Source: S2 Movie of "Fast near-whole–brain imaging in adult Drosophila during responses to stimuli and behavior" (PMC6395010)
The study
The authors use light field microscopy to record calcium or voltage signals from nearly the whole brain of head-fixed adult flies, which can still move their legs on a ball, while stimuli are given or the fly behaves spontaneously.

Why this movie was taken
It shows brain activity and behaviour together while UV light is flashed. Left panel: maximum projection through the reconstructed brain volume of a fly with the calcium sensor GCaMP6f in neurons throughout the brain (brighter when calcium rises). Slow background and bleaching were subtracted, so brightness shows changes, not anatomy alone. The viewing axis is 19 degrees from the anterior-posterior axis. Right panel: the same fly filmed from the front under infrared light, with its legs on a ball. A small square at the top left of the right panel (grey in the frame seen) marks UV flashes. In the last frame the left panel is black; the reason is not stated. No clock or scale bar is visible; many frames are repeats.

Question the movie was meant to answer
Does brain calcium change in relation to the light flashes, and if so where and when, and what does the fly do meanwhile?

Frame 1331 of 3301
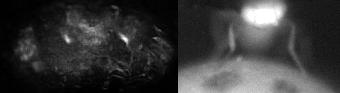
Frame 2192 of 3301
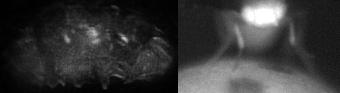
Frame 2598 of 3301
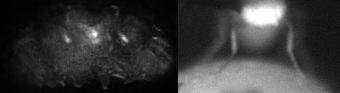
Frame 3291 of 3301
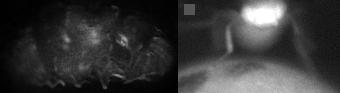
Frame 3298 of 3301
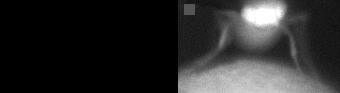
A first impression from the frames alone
Optic lobes become active one side at a time in darkness. With no flash marker and the fly nearly still, one lobe brightens slowly and is patchy by frame 2732. At frame 3109 the opposite lobe carries small bright foci instead. The rest of the central brain is dim apart from the midline and lateral patches, so this is not a broad arousal signal. Both sampled episodes fall late in a dark interval, shortly before a regularly timed flash. Inference: spontaneous or rebound activity in visual circuits, or less likely an expectation of the periodic light. Two sampled episodes cannot separate these from chance or from tissue moving through focus.

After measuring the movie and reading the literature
Spontaneous optic-lobe discharges, already noted by authors
While the fly stood still between UV flashes, one optic lobe lit up once and two spots in the other lit up once, but similar discharges occur in recordings without UV flashes and the authors already describe events of this kind, which they think are likely due to stray imaging light.

The tests that would settle the cause could not be run: there is no calcium-insensitive channel for this fly, no omitted flash, and the blind norpA movie did not show the lobes clearly. What follows is what was seen in one fly.

In one of seven dark intervals the image-left optic lobe brightens while the fly stands, from 25.5 to 41.4 grey levels, as the right lobe falls from 34.7 to 19.9 and the central brain from 57.3 to 34.5. Noise in a lobe mean is about one grey level. Pixels cross half-rise in order over frames 2665-2695. In the last interval two small right-lobe spots rise together about fourfold, without the lobe as a whole brightening. 'One lobe at a time' therefore joins two unlike events, each seen once.

Displacement is the most serious measurement against a neural reading. Event 1 coincides with the largest dipole and edge signals of any interval end. Yet registered shift is small, the regression leaves 20.5 against an SD of 2.9, and almost equal dipoles at frames 751 and 1939 came with no lobe rise. A change of focus is not excluded.

Expectation of the flash is poorly supported: one clear event in seven intervals, three further tiny positive changes within noise, and right-hand spots that run on into the flash. Rebound fits poorly too: OFF responses are prompt, mainly on the right, and differently patterned.

Three of four other movies, without UV flashes, contain focal lobe discharges: S1, S3 and S5. They also limit the claim. Of four S1 peaks, two overlap odor and three occur with above-median ball movement. S3 has two-sided as well as one-sided episodes, and its lobes correlate at 0.93. So neither standing nor one-sidedness is a general feature.

'Darkness' misleads: the blue excitation stays on, and the authors state that its scatter reaches photoreceptors. The same Methods passage describes sudden discharges in medulla columns projecting to the lobula and large waves on medulla and lobula, likely from the excitation light, perhaps intrinsic. Fig 7 plots isolated one-lobe discharges; Fig 4 shows paired medulla and lobula maps. S15, probably this fly, shows only flash-locked medulla components. Figs 2C, 3, S5, S7, S9, S10 and S16 were not opened.

Verdict: confirmed in the pixels, about 80% likely neural, and of a class the paper already reports. What remains is left-right independence in one fly, which uneven eye shielding could explain. Low interest.

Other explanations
Anticipation of the periodic flash: the decisive omitted-flash test cannot be run. Against: 1 clear left event in 7 intervals, the right spots once in 7 and continuing into the flash, and discharges in 3 movies without UV flashes. For: both episodes lie late in a dark interval, and 4 of 7 late-dark left changes are positive (three negligible). About 3%.
OFF rebound: against - OFF responses are prompt and mainly right (+10.5 to +14.6 right, -1.7 to +4.2 left) and the event map does not match OFF maps (r -0.24 to 0.16). The left rise starts about 100 frames after light-off. About 5%.
Brain displacement or focus: for - the largest dipole and edge values coincide with event 1, and no reference channel exists. Against - small registered shift, residual 20.5 against SD 2.9, and near-equal dipoles without a lobe rise at 1939 and 751. It probably explains part of the lateral patches and ventral edge. About 10% for the lobe events.
Preprocessing (15-30 s box subtraction, SVD removal of movement components): could shift baselines, unlikely to create a local transient of about 1 s; not tested on raw data. About 2%.
Rest-related activity: 2 of 2 main-movie episodes are at rest, but 3 of 4 S1 focal peaks occur with above-median ball change (4.5-5.4; median 3.7), so rest is not required.

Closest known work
PMC6395010 (opened) is the nearest: same preparation, both kinds of event named with likely causes. What is left is only the left-right independence and timing in this one fly, which was not found in the passages and figures read.
PMC10168698 (opened by keyword): later light-field study of walk-related activity; the passages returned report optic-lobe components but no discharges or waves.
PMC3012687 (search listing only): intrinsic activity in the fly brain during visual choice; multiunit and local field potentials.
Eight searches returned nothing closer. Patterned activity in the developing fly visual system is recalled, not tested.

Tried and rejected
Periodic anticipation: all seven dark intervals measured; one clear left-lobe event.
Rebound: event map against ON maps r -0.49 to 0.26, against OFF maps -0.24 to 0.16.
Occlusion of the next flash: left ON response after event 1 is 4.7, against 12.1 before, but it is also 5.3 at the following flash, so gradual habituation explains it as well.
Motion: edge registration and regression; weakened, not excluded.
Repeated frames: one identical pair among sampled brain frames; brain panel valid to 3289.
Same-fly test for S1: mean-image correlation 0.84 after shift, 0.34 after high-pass; likely, not proved.
One-sidedness elsewhere: left-right whole-lobe correlation 0.43 in S1, 0.93 in S3, 0.46 in S5, so it is not general.
S4 norpA: lobes unclear in the six frames viewed, not used.

